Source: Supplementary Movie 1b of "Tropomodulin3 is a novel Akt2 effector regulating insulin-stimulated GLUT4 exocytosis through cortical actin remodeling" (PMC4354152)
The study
The authors use cultured mouse 3T3-L1 adipocytes to ask how signalling through the kinase Akt2 connects to the actin cytoskeleton and to delivery of GLUT4 to the plasma membrane, and whether the actin-capping protein Tropomodulin 3 has a part in it.

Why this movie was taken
It is the insulin-treated control ("Scr", the control for the shRNA knockdown cells), to be compared with an untreated control cell and with knockdown or mutant cells in other movies. A living adipocyte expresses Lifeact-tdTomato (red), which labels filamentous actin. It was serum starved for 2 h, kept at 37 °C and given 100 nM insulin at time zero. TIRF microscopy shows only about the lowest 200 nm of the cell, next to the coverslip, so brightness reflects labelled F-actin in or entering that layer. Single panel; one image every 15 s for 30 min. The file repeats many frames. No clock or scale bar is visible in the supplied frames.

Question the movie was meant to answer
Does F-actin near the plasma membrane change after insulin is added, and if so, when and in which parts of the cell?

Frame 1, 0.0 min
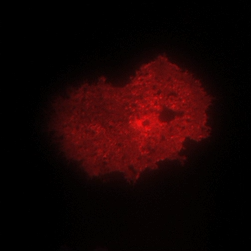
The adipocyte clears glucose from the blood by moving GLUT4, which in the unstimulated cell is held mostly in internal vesicles, to its plasma membrane. Earlier work established the main route: the insulin receptor activates PI3-kinase, then Akt2, which releases a brake on the Rab GTPases that drive these vesicles to dock and fuse. Insulin also remodels cortical actin, the filament mesh under the membrane, which could tether vesicles, block them or help them fuse. Tropomodulin 3 caps the slow-growing pointed ends of filaments, so it could link Akt2 to that mesh; this control cell shows the response with Tropomodulin 3 left in place.

Serum starvation should have brought signalling close to its basal level, and insulin has only just arrived, so this frame is the baseline. The cell already keeps a thin, uneven cortex at its base: Lifeact marks a fine mesh with small puncta, densest around the middle of one lobe, while the ragged margin has short points but no continuous bright actin band or broad ruffle. The sharp gaps in the signal are probably places where lipid droplets or other organelles exclude actin, or where the membrane arches away from the coverslip beyond TIRF's reach.

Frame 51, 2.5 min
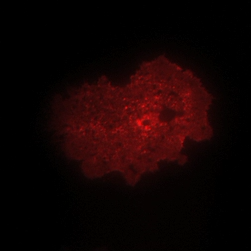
The adipocyte is starting to remodel its actin within the first minutes of insulin, most clearly at its edge. For about the first minute the margin stays ragged; then, from roughly 1.5 to 2.5 min, short points along the lower and right-hand borders fill out into smooth, rounded lobes that reach slightly outward. In many cells, PI3-kinase activates Rac, and Arp2/3 then builds branched actin that pushes out such sheets, so this is probably early lamellipodial spreading. The delay fits the time signalling needs to reach actin. The new lobes are still evenly dim, so the cell has not yet built a dense actin band there.

Further in, the diffuse mesh fades while discrete F-actin puncta stand out, especially around the central gap. Some basal filaments may be disassembling or regrouping into patches, but bleaching or a small focus shift could also lower the haze. A general rise in basal F-actin is not yet visible.

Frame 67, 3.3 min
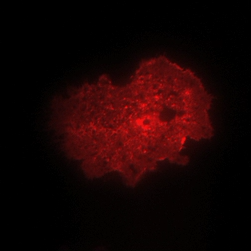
The adipocyte now starts to accumulate F-actin at particular sites along its edge, about 3 min after insulin. At the notch in the right-hand border, Lifeact brightens from about 2.8 min into a compact patch by 3.3 min, while thin actin rims appear along the upper edge and parts of the lower edge. Since the outline moves little there, new filaments are probably packing behind the membrane rather than driving much spreading; in other cells, Rac and Arp2/3 build such edge networks. Only the small lobe below the notch clearly widens.

The whole base also brightens by about a quarter, but this only returns it to its time-zero level, and most of the interior gains in nearly the same proportion. Equally broad steps occur in the study's untreated cell and in one given latrunculin, which blocks filament assembly, so this part is probably focus or illumination rather than new actin. In the left lobe, however, many puncta give way to short, linked strands. A brightness change would not rearrange them, so filaments may be growing or being bundled between the puncta.

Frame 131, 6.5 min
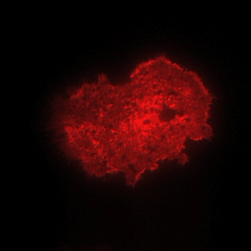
The adipocyte now turns its scattered edge sites into a patchy cortical actin band. The base dims to about 4.0 min, brightens to 5.0 min, slips back and rises again by 6.5 min, when it is about a quarter brighter than at 3.3 min. Part of that broad rise may be focus or illumination, but the margin gains more than its share: F-actin in the left border zone increases by about 60% and the right rim by about 30%, while the bright meshwork around the central gaps gains only about 20%. A patchy rim now follows the upper lobe, right border and lower points. Insulin signalling is therefore probably favouring assembly at the edge.

The patch at the notch fades between about 4.5 and 5.5 min, so it was a short-lived local burst rather than the start of a lasting band. On the left, from about 5 min, clustered actin forms an inner border behind a dim, finely spiked fringe, perhaps thin or lifted membrane.

The outline hardly advances, and the smooth lobes turn ragged, so assembly seems to thicken the cortex more than it spreads the cell. Lifeact cannot show whether GLUT4 is arriving.

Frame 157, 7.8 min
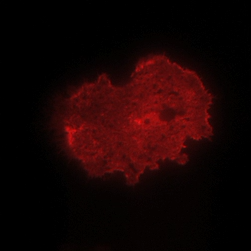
The adipocyte now loses fine interior F-actin while keeping more of it at the edge. The base goes on brightening to a peak at about 6.8 min, then dims from 7.0 min, most sharply between 7.3 and 7.8 min. A focus or illumination change could cause much of so quick and broad a fall, but the loss is uneven. Around the small central gap it reaches about 30% relative to 6.5 min, against about 10% in the left border zone, and the central puncta and dense meshwork give way to a smoother layer, leaving one small patch beside the small gap. The rims stay sharp meanwhile, so defocus alone is unlikely. Interior filaments may be severed and depolymerised faster than they are replaced, as cofilin does in other cells, or the central cortex may have lifted slightly.

At the same time the inner border on the left condenses from about 7.0 min into a compact, bright band, and rims persist along much of the margin, thickening on the upper lobe. F-actin is therefore becoming relatively more peripheral, perhaps through local assembly or contraction, while the outline barely moves.

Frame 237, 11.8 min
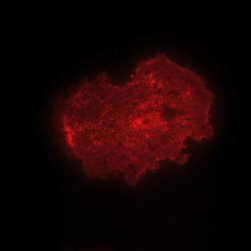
The adipocyte first concentrates F-actin in its edge, then rebuilds fine structure inside while parts of the edge thin. The interior stays smooth until about 9.2 min; puncta and short strands then reappear around the central gaps and across the left lobe, so the earlier loss did not end the response. The left band strengthens to a peak at about 10.5 to 11 min, and by 10.4 min the marginal rim is thicker too. A broad step near 10.3 min may be partly focus or illumination, and overall the base at 11.8 min is no brighter than at 7.8 min; what has changed is where the filaments lie.

From about 11.1 min the left band shrinks and rims along the upper left, upper lobe and lower left fade, while actin persists beside the small gap and new clusters brighten in the upper lobe. These opposite changes are hard to explain by focus, so the edge gain was temporary. Where the rim thins, the lower left edge and right-hand corner become smooth, dim lobes, perhaps renewed thin protrusion. Insulin may be sustaining local cycles of assembly and disassembly, as feedback does in other cells, but at different times in different regions.

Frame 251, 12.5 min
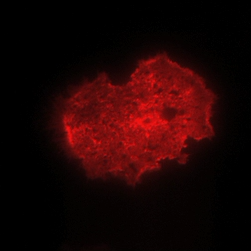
The adipocyte shows little regional change in basal F-actin during a broad brightening, while its edge turns from smooth to ragged. Between 11.8 and 12.5 min the base brightens by about a third, starting with one step at 12.0 min, but every interior region gains in nearly the same proportion, including the dim upper left and the meshwork around the small gap. Such an even change is probably mostly focus, illumination or contact, as similar steps occur in untreated and latrunculin-treated cells in the study's other movies. The patches around the small gap look joined at 12.5 min, but that region has not gained faster than the rest, so a central burst of assembly is not shown.

The edge does change shape. An actin arc becomes clearer at the base of the dim lower left lobe, the upper-lobe rim strengthens slightly, the right-hand corner is drawn toward a point and the small lobe below the notch narrows. As at 6.5 min, smooth lobes give way to a ragged margin. Protrusion there was therefore brief; perhaps a contractile cortex pulls thin sheets back. The left band does not gain relative to the rest.

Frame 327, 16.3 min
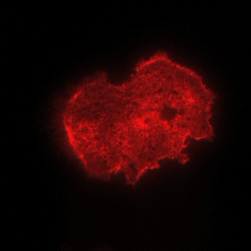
The adipocyte now shifts F-actin outward into a more continuous cortical band. Brightness of the whole base falls to about 13.3 min, rises to a plateau from 14.0 to 14.8 min, dims by 15.5 min and partly recovers by 16.3 min, when it matches 12.5 min; these swings are broad and probably owe much to focus or illumination. Beneath them the distribution changes steadily. Actin around the small gap and in the region below it falls by about a tenth and ends mainly as a patch beside the gap, whereas the rim thickens along the upper lobe and the left band extends up and down the left margin. Focus or bleaching would hardly produce opposite changes in centre and edge, so insulin-stimulated cells of this kind may be assembling actin at the cortex while thinning it centrally.

In the lower part of the left lobe, puncta become a net of linked strands, and short parallel streaks form beside the lower point, where the margin draws in slightly. Filaments are probably being bundled there, perhaps under myosin tension. The outline otherwise barely advances, so the cell is reinforcing its cortex rather than spreading.

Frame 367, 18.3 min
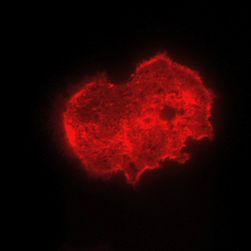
The adipocyte builds new F-actin assemblies at particular interior sites. A cluster near the right border strengthens from about 16.8 min while the rest of the base dims to 17.3 min, and from about 17.5 min a dense tract forms between the lobes, below and left of the small gap. By 18.3 min both have gained about 30% since 16.3 min, against under 20% for the base as a whole. Because these sites grow while their surroundings fade, local assembly, or gathering of existing filaments, is more likely than a focus change.

The sharp jump between 18.0 and 18.3 min is different: it brightens almost every region by the same proportion, so it is probably focus, illumination or contact. The collar that becomes obvious around the small gap appears with that jump and has gained less than average since 16.3 min, so it need not be new actin.

The cortex strengthens as well: the left band and right rim gain about a third, and the upper-left rim extends toward the cleft. The streaks beside the lower point dissolve into a smooth rim, so any bundles there were short-lived. The outline stays nearly fixed, which suggests filament turnover within a reinforced cortex rather than spreading.

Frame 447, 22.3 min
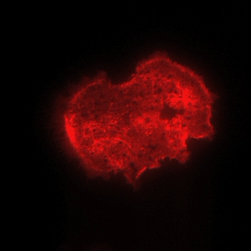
The adipocyte moves interior F-actin toward its right side. The cluster in the right lobe persists and spreads, and from about 19.5 to 21 min the meshwork between the large gap and the notch becomes denser; by 22.3 min the meshwork has gained about 8% and the cluster holds its level, although the base as a whole is about 10% dimmer than at 18.3 min. The tract between the lobes loses about a quarter and is largely dispersed by 19.5 min, so that assembly lasted only about two minutes. The actin around the small gap merely follows the general trend. Broad steps up at 20.0 and 20.3 min and down at 21.3 min affect nearly all regions alike and are probably imaging or contact changes, but they cannot produce these opposite local shifts.

In the left lobe, a network of linked strands persists and a curved strand stands out by 22.3 min, probably a bundle. The left band remains bright, but rims thin along the upper left, the lower edge and the left side of the lower point, while dim fringes extend beyond the upper rim. The lower part of the notch fills in, a small local advance. Cortical reinforcement therefore remains dynamic and uneven.

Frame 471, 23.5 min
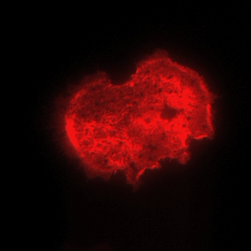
The adipocyte extends its right-side meshwork during another broad brightening. From about 22.7 to 23.5 min the base brightens by some 17%, but the cluster in the right lobe, the actin around the small gap, the left lobe and even the dim upper left all rise by roughly similar amounts. The general part is therefore probably focus, illumination or contact, and it does not show that the dense sites seed the growth, although the brightest sites are close to the display limit.

Some local remodelling stands out. The right-lobe cluster and the meshwork near the notch spread until they join around the large gap, filling its narrow right-hand arm, and actin returns in the zone between the lobes, which gains about 30%. In the left lobe, the curved strand loses its separate outline by 22.9 min as the strand network below it thickens. Filaments there are probably still being added or gathered sideways into the network.

The cortex responds unevenly: actin thickens along the right border above the notch, the upper-left rim becomes patchier, and the left band does not widen. A dim fringe grows beyond the rim of the upper lobe, perhaps thin protrusion, but the outline otherwise barely advances.

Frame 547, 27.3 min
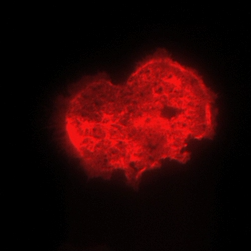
The adipocyte redistributes its basal F-actin away from the right-lobe cluster. The cluster breaks into an open meshwork by 26.6 min, leaving one compact patch higher in the lobe, and the large gap's right-hand arm reopens; over the interval the cluster and the meshwork near the notch lose about a tenth while the whole base gains slightly. Filaments there are probably being severed faster than replaced. The base also brightens to about 25.5 min, drops at 26.3 min and rises again by 27.3 min, but these steps are broad and probably reflect focus, illumination or contact. Actin around the small gap changes little overall.

Meanwhile the left band widens inward into a thick wedge, broadest at about 26 min and already slightly narrower by 27.3 min, and the strands beside it gather into star-like nodes and rings, perhaps through crosslinking and myosin tension. The upper lobe gains a smoother, more continuous rim and pushes slightly into the cleft. These opposite local changes argue against focus or bleaching as their cause.

Along the right border a dim fringe extends beyond the actin rim, probably thin protrusion, whereas the notch cuts back in, undoing part of its earlier filling. Nearly half an hour after insulin, the cortex is still turning over.

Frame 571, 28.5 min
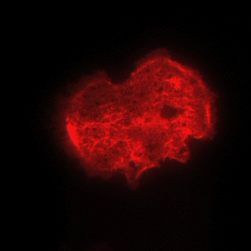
The adipocyte rearranges the actin strands of its left lobe while its base as a whole dims. The dimming, about 16% between 27.3 and 28.5 min, is shared almost equally by the dense centre, the dim upper left and the strand-rich lower left, so it is probably mainly focus, illumination or contact rather than disassembly of any one network. The actin around the small gap looks patchier as it dims, but loses no more than the rest.

Other changes go beyond brightness. The left wedge shrinks back toward a narrow band, so its inward growth was temporary, and the star-like nodes loosen into slender, branching strands and long arcs. These are probably bundles, perhaps being pulled straight by myosin, though lower haze would also make them stand out.

The cell is still building at its edge. The inner part of the notch fills in, first closing off a small dark hole by 27.8 min and then partly covering it, which leaves the small lobe below rounded with a thin actin rim. The dim fringe above the upper lobe becomes smoother, probably through thin protrusion. Local assembly therefore continues, although the overall outline barely moves.

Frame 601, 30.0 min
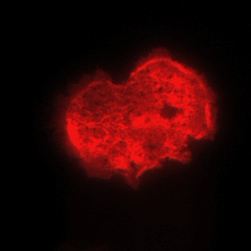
The adipocyte ends the half hour with its cortex still changing. The base stays dim until about 29.2 min, brightens modestly, and jumps by about a tenth in the final image alone. That last jump is broad: the upper left and the left band rise in step with everything else, and the dense plaque around the small gap appears only with it. It is therefore probably imaging or contact rather than a new burst of assembly. The upper lobe, however, gains about a third since 28.5 min, more than the rest, and its rim becomes thicker and more continuous. At the base of the left lobe, branching strands thicken into patches, perhaps because surviving bundles seed new mesh.

The edge remains changeable: the notch reopens by 29.5 min, so its filling was brief, while the dim lower-left fringe smooths, probably as thin protrusion.

In this cell, then, F-actin gains at the edge from about 3 min and becomes reorganised throughout the base. The last ten minutes average about 60% brighter than the first two, against about 15% in the study's untreated cell and 25% in an insulin-treated Tropomodulin 3 knockdown cell. That fits an insulin response helped by Tropomodulin 3, but one cell of each cannot establish it.

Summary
The adipocyte takes up glucose by sending GLUT4 vesicles to its plasma membrane through insulin, PI3-kinase and Akt2 signalling; the cortical F-actin beneath that membrane may tether, block or help those vesicles. At time zero the starved cell holds a thin, uneven basal mesh with no continuous rim. Its edge rounds into dim lobes by 2.5 min, F-actin gains locally at the edge from about 3 min, and by 6.5 min a patchy rim and a left border band have formed. Interior puncta fade at about 7.8 min and return after 9.2 min. Local assemblies then come and go over minutes: the left band peaks near 11 min, the upper rim strengthens and thins more than once, a tract between the lobes forms and disperses around 18 min, and a cluster in the right lobe builds to about 22 min and breaks up by 26.6 min. In the left lobe, puncta give way to linked strands and probable bundles. The whole base also brightens and dims in repeated steps, but so evenly that these are probably mostly imaging changes. Beneath them it gains slowly, to about 60% above its starting level. The outline changes little, so the cell mainly reinforces and turns over its cortex.

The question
The movie answers partly. Lifeact shows that F-actin near the basal membrane changes from about 3 min, first at the edge. Comparing the last two minutes with the first, the gain is strongest along the margin, where the upper and right rims and left band more than double; the upper lobe, right lobe and lower left lobe rise by about 80%. The upper left gains about 30% and the actin around the small central gap, bright from the start, only about 15%. Bleaching cannot explain a rise, and focus or contact cannot easily explain so uneven a gain or the new strand network. In the study's other movies an untreated cell gains about 15% over the same period and an insulin-treated Tropomodulin 3 knockdown cell about 25%, which supports an effect of insulin. With one cell of each and no pre-insulin frames, it is not proof.

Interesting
First, the whole base flickers by 10 to 15% between successive images. In the untreated movie two separate cells flicker in step, and a latrunculin-treated cell, where filament assembly should be blocked, also rises and falls over minutes, so I am fairly sure that these are mainly focus or illumination changes and not bursts of assembly. A membrane marker imaged alongside Lifeact would remove them and show whether any true pulse is left.

Second, the local assemblies are short-lived and out of step: the notch patch and the tract between the lobes each last about two minutes, while the left band persists from about 5 min but widens and narrows. This could reflect local feedback between filament assembly and severing; I am sure of the events, but not of the cause. Rac or Arp2/3 inhibition would test it. Rac's part in adipocytes has been disputed, although one study finds it is needed for insulin-dependent GLUT4 delivery (PMC6861951).

Third, dim fringes persist outside the actin rim late in the movie, especially beyond the upper lobe and lower left margin. They may be thin protrusions with sparse actin, or membrane lifted from the glass; a membrane dye with interference reflection imaging would separate these. The upper left lobe also lags while the neighbouring left band thickens, so signalling or adhesion may differ between regions. Imaging a PIP3 reporter, an adhesion marker and labelled GLUT4 with Lifeact would test this and show whether vesicles favour actin-rich sites.

